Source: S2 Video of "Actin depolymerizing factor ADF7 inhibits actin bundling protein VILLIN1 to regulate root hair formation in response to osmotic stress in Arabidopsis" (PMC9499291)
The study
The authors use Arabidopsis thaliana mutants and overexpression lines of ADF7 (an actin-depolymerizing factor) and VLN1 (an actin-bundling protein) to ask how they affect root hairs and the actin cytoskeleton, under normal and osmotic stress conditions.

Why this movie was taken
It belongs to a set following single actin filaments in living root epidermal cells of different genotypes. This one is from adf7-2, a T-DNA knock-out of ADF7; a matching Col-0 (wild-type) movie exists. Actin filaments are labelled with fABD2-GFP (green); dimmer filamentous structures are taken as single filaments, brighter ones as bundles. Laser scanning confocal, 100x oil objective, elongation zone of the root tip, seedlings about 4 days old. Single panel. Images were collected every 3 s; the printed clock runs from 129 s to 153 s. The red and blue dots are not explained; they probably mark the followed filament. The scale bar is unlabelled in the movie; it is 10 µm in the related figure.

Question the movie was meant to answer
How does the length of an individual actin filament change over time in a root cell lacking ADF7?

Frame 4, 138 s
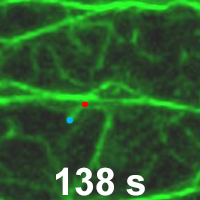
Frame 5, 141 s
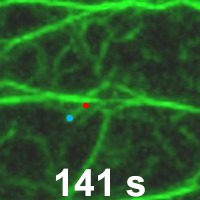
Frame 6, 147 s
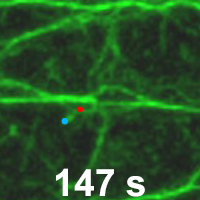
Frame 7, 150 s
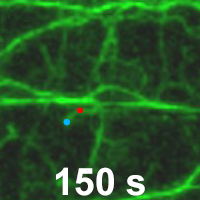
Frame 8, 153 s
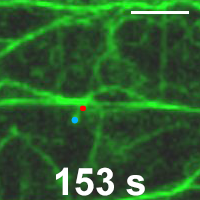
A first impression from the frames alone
The central bundle sags with the filament, and late 'shortening' is mostly sideways motion. Seen: the middle of the central bundle moves about 1 µm toward the followed filament between 129 and 153 s, while the bundle's visible left and right ends hardly move, so this is bowing and not simple stage drift. Measured from the bundle and not from the image frame, the free tip stands roughly 5.5 µm away at 129 s and 3.3 µm at 141 s, then about 3.8 µm at 147-150 s and 3.3 µm again at 153 s (rough readings, bar taken as 10 µm). From 141 to 153 s the tip therefore makes no net retreat toward the bundle, although dot spacing falls by about a third. In the last step the tip moves more along the bundle than toward it and the filament swings steeper. Inference: real loss is best supported before 141 s. Later loss may be partly rotation, base movement or zippering. This also tempers the earlier notes, which read the outward shift by 147 s mainly as sliding or tip growth.

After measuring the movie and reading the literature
Actin bundle flattens while side filament shortens
In one plant root cell lacking ADF7, an arched actin bundle flattened and moved about one micrometre toward a slanted side filament, whose marked length also fell, but the movie cannot say how much of the late fall is true loss of actin.

One slanted, dim filament beneath a thick bundle was followed in one adf7-2 root cell. What cannot be tested comes first: there are no z-stacks, no unmarked images and no second mutant filament, so true contour loss cannot be separated fully from tilt or base sliding.

The reader's motion is real. From 129 to 153 s the middle of the bundle moves 1.15 µm toward the filament, its ends 0.3-0.5 µm, and other bundles do not share the shift. But the bundle starts arched and flattens rather than sagging below a straight line. In the one other movie traced, from Col-0, part of a bundle shifts about as far, and its followed filament also pivots while shortening. Neither is therefore special to the mutant.

The distances also hold. After 141 s the tip comes only 0.23 µm nearer to the bundle midline although the dots close by 31%, 3.50 to 2.42 µm. The conclusion drawn from this is weaker. For a slanted filament, steepening pushes the tip away from the bundle (0.72 µm expected) and shortening pulls it closer (0.67 µm expected), so little net change is what the two together predict. In-plane rotation can hide shortening but cannot shorten the dot spacing.

Evidence against confident late loss is substantial. With 1.5 px dot error, the loss by 150 s is not different from zero and that by 153 s barely is. My first contour trace used the red dot's row to place its endpoint. Repeated without it, the contour to the side branch falls from 141 to 153 s in 54 of 54 settings, but hardly changes by 150 s, rises at 147 s, and its last-step drop is about matched by the branch moving 1.04 µm closer to the base. The base also sits at a kink where the filament seems to continue into a faint strand, and brightness and contrast dip at 147-150 s. I put real late shortening at 0.65 and depolymerization as its main cause at 0.45. Earlier loss, to 141 s, is better supported (-2.68 µm in dot spacing; contour falls in the printed settings).

Figure 4A prints these frames as depolymerization, and Methods define rate as length change over time; I found no mention of bundle movement. The nearest paper opened, PMC13280191, already describes slow end loss and cites myosin-driven buckling in epidermal actin. What remains is a measurement caution from one filament; what moves the bundle is untested.

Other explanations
(a) In-plane rotation alone: for, 17° steepening; against, rotation conserves length and would move the tip outward. About 0.05.

(b) Base sliding, zippering or inconsistent red-dot placement at a kink: for, base-to-midline distance 1.16, 1.73, 1.67, 1.22 µm, the filament seems to continue into a faint strand beside the bundle, and the base-to-branch gap shrinks 1.04 µm in the last step; against, no bright strand is seen growing by an equal amount, but this was not measured. About 0.25.

(c) Tilt or focus change: for, brightness and contrast dip at 147-150 s, 0.5 µm slice; against, the shortest spacing is at 153 s, when contrast has recovered. About 0.25. Cannot be tested without z-stacks.

(d) Whole-field drift: contradicted by differing shifts of other bundles.

(e) Steady tip loss throughout: dot slope -0.216 µm/s (95% -0.291 to -0.141) for 129-141 s and -0.083 (-0.165 to -0.002) for 141-153 s. The intervals overlap, so a late slowdown is suggested, not shown.

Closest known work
PMC13280191 (opened at passages) is the nearest: hypocotyl epidermal actin, pointed-end loss about 0.2 µm/s, and a statement citing Cai et al. 2014 that myosin XI generates forces that buckle filaments and remodel the array. Same: slow end loss and actin shape change. Differs: hypocotyl, single filaments; no bundle with attached filament in the passages read. Left as new: only the geometric caution in this one movie.

PMC9499291 (source, opened): same frames, read as depolymerization.

PMC10101649 (opened at passages): CDPK16/ADF7 in pollen, ImageJ filament rates; no bundle motion in passages read.

PMC7154765 (opened at passages): root epidermal actin arrays; no bundle flattening in passages read.

Staiger 2009 and Cai 2014 were not reached and are leads only.

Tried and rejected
Signal beyond the blue dot: uninformative, because the random-line threshold (45-93 grey levels) was as high as the signal. Optical flow across movies: no usable comparison. Global phase correlation failed on a software error; replaced by template matching with a shift control. First contour test: withdrawn as independent support because its endpoint used the red-dot row; replaced in a check, where the branch landmark proved to move too. Ridge trace at 129 s near column 117 and contour at 153 s with row 120 are failed traces.

